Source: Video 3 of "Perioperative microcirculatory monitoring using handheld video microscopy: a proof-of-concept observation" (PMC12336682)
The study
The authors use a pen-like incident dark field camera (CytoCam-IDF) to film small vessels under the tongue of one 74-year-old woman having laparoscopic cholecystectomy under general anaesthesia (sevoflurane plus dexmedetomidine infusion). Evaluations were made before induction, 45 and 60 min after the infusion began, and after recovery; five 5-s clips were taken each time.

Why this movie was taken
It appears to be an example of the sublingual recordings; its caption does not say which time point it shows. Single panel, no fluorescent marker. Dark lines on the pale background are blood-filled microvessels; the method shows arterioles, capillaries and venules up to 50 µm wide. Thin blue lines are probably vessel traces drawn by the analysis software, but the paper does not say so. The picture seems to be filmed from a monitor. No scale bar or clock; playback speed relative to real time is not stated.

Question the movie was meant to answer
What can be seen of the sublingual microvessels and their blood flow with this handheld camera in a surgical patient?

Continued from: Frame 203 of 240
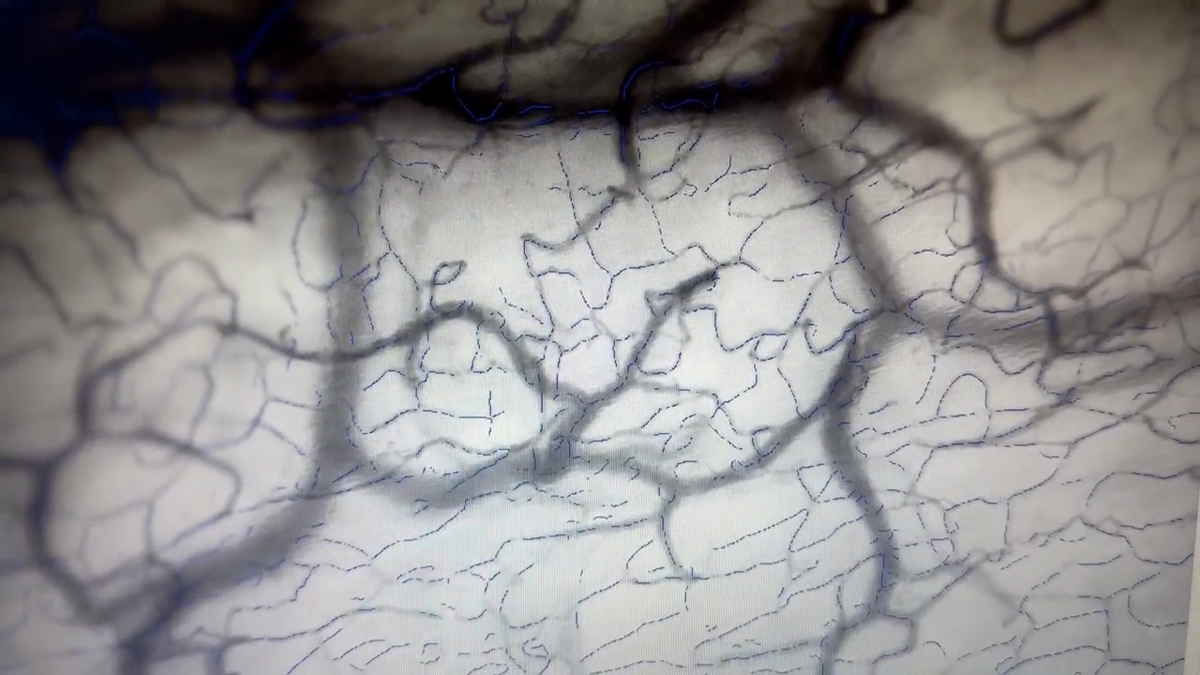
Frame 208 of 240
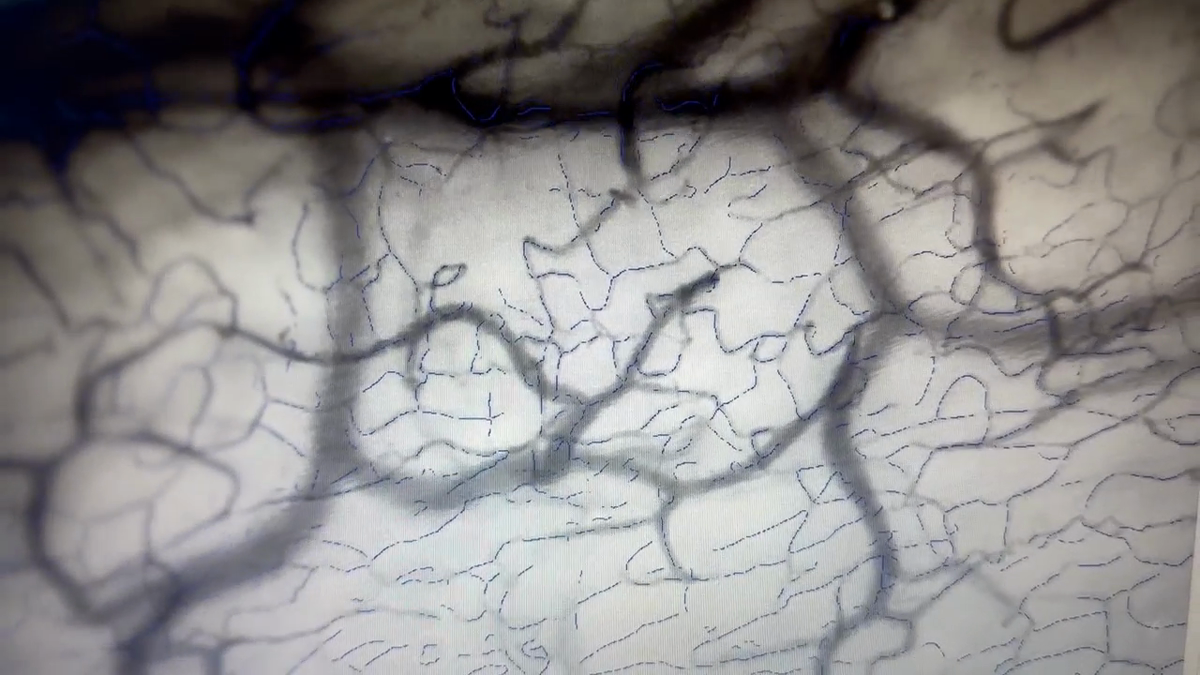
The sublingual bed keeps its perfusion pattern over these few frames: the trunks at the three-way junction stay equally wide and dark, and the capillary loop just inside the central territory stays filled.

The one local change lies between the diffuse descending trunk and the darker curved vessel beyond it, where small capillary-sized loops look doubled from frame 204 and single again by frame 208. Capillary recruitment, with an arteriole relaxing and red cells entering previously plasma-filled segments, would be the interesting reading of newly visible loops. However, the picture jumps at frame 204, leaving the traces displaced from their vessels toward the edges of the field, and then realigns in steps. No filling front advances from an inlet, and the larger vessels keep their calibre. This is a fault of the recording, and the loops were already regaining clarity before it. Changes in apparent capillary number in this clip are therefore weak evidence of altered perfusion. The jump also prevents following blood along the arch across these frames.

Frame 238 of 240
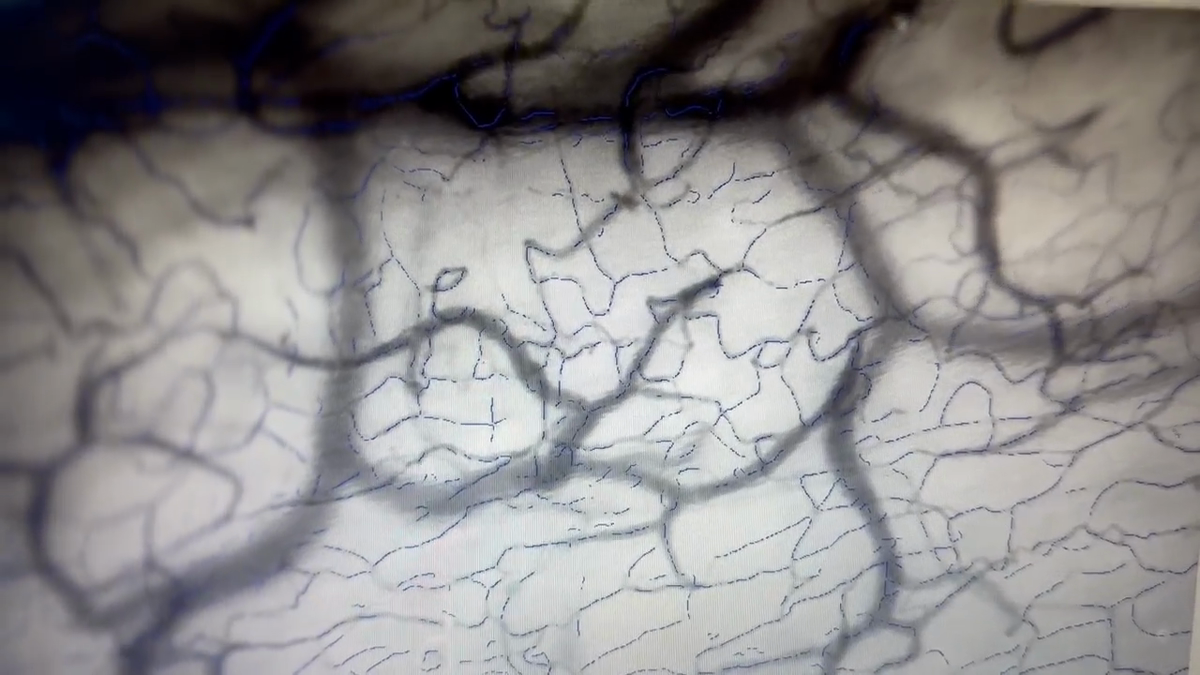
The arched vessel still carries blood toward the confluence, and a third dark phase reaches its crown at about frame 225, some 72 frames after the last. The descending limb darkens after it, so the alternation between cell-rich and cell-poor blood continues. In the curved vessel a pale stretch again moves toward the dark edge trunk from about frame 224. The recurrence in separate vessels favours a common driving rhythm over a local change in one arteriole.

The small vessels between the diffuse descending trunk and the curved vessel are clearest at about frame 220 and then pale together from about frame 228. Vasomotion, in which a feeding arteriole rhythmically narrows and relaxes, could switch a capillary group off and on like this. But several loops and cross-branches soften at once with no emptying front, and the wider vessel crossing the trunk blurs while staying dark. This is the same group that faded earlier, so repeated loss of image detail and overlaid trace remains more likely than derecruitment.

The trunks at the three-way junction hold their width, and the capillary loop inside the central territory stays filled.

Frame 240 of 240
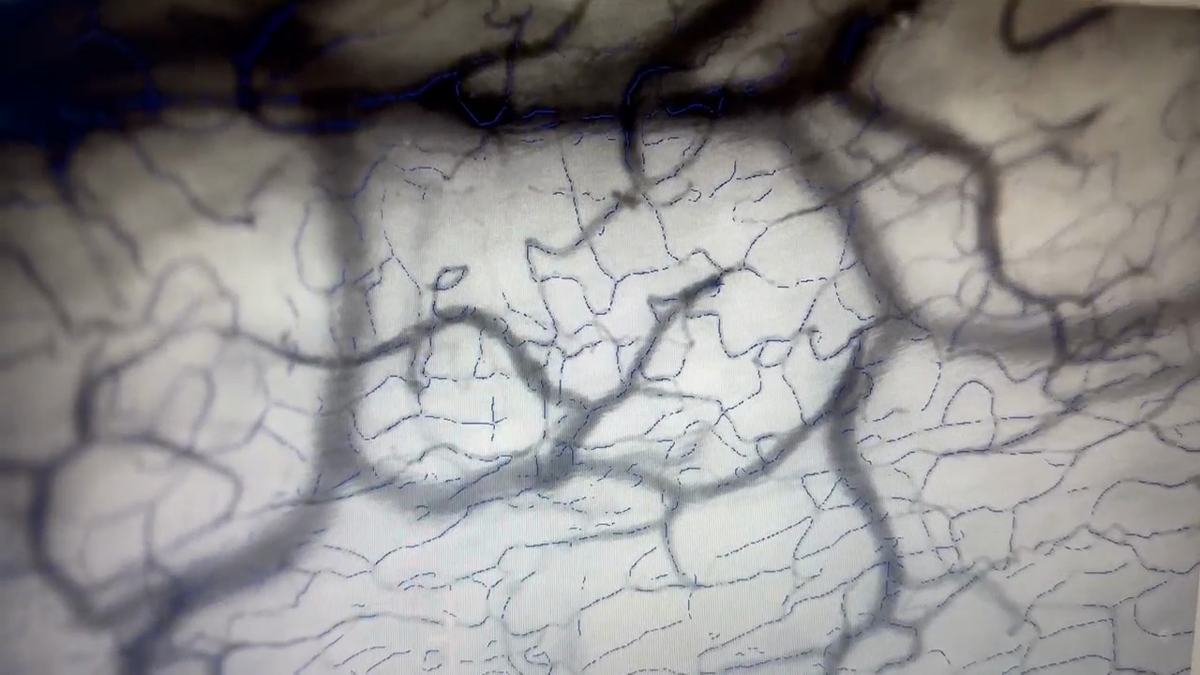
The sublingual bed ends the clip with its red-cell filling unchanged. The diffuse trunk and the curved vessel keep their width, and the capillary loop just inside the central territory stays filled.

The small vessels between those two trunks remain pale and soft through the last frames, in the same positions as before, and the wider crossing vessel is equally blurred while staying dark. With no emptying or filling front, loss of image detail still explains this better than a feeding arteriole narrowing.

Overall, the clip shows a connected, blood-filled network in which several vessels are visibly flowing: the arch and the oblique branch drain into the central confluence, and cell-rich and cell-poor blood alternate along the arch. Flow in the broadest trunks and the finest, traced capillaries was not resolved. Visible flow in some vessels cannot show that oxygen delivery was adequate or how the anaesthetics affected it.

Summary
Sublingual arterioles set flow into capillaries, where red cells release oxygen before collecting in venules. Haemoglobin makes the red-cell column dark; walls and plasma stay largely invisible. Times are frame numbers because real playback speed is unknown.

From frame 1 to 240 the bed stayed well filled: broad trunks kept their width, the small loop above the arched vessel stayed filled, and no territory emptied lastingly. Blood moved throughout. The arch and the oblique branch ran into the central confluence, as collecting venules would, and the curved vessel ran toward the dark trunk along the edge of the field. In the arch, dark columns at the crown (about frames 69, 153 and 225) alternated with paler ones (about 93 and 173), which reached the limb near the confluence about 15 to 20 frames later. Flow sped up and slowed between roughly a tenth and a third of a vessel width per frame.

Other changes belonged to the recording. The polygonal mesh sharpened from frame 46. The group between the diffuse trunk and the curved vessel softened from about frame 120, recovered from about 166 to 220, and was soft again by 238 to 240. Its vessels looked doubled at frames 204 to 207 during a jump in the picture. These vessels changed together without a filling front.

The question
The movie answers it in part. It shows what the camera can resolve in this patient: a connected network of venules and capillary-sized vessels filled with red cells, with sharp fine vessels crossing more diffuse trunks. Flow and its direction can be followed in middle-sized vessels, clearly between frames 68 and 106 and again between 153 and 193, and the paper's untraced movie of the same site shows the same directions in the arch, oblique branch and curved vessel.

Flow in the broadest trunks and finest capillaries is not resolved, partly because traces cover many capillaries. Without a time scale or scale bar, speed cannot be given in physical units. The unknown time point prevents any conclusion about anaesthesia.

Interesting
1. Dark and pale columns alternate in the arch about every 70 to 85 frames, and the curved vessel speeds up with a similar rhythm. Heartbeat or ventilation reaching the whole bed, or shared vasomotion, could drive it. The alternation is fairly certain, its cause a guess. Raw clips with their frame rate, heart rate and ventilator rate would test it.

2. Paler blood appears in the arch beyond the point where the hanging branch and the small loop join it. One of these probably adds cell-poor blood, more visibly in some phases of the rhythm. The paling and its movement are fairly certain, the source not. Untraced space-time plots along each side branch would identify it.

3. Beyond the diffuse trunk, blood parts in two directions, into the arch and back toward the polygonal mesh. The joining vessel there could be a feeding vessel or a link between two venules. The divide is moderately certain, the vessel's identity not. Following it upstream and through depth would distinguish these.

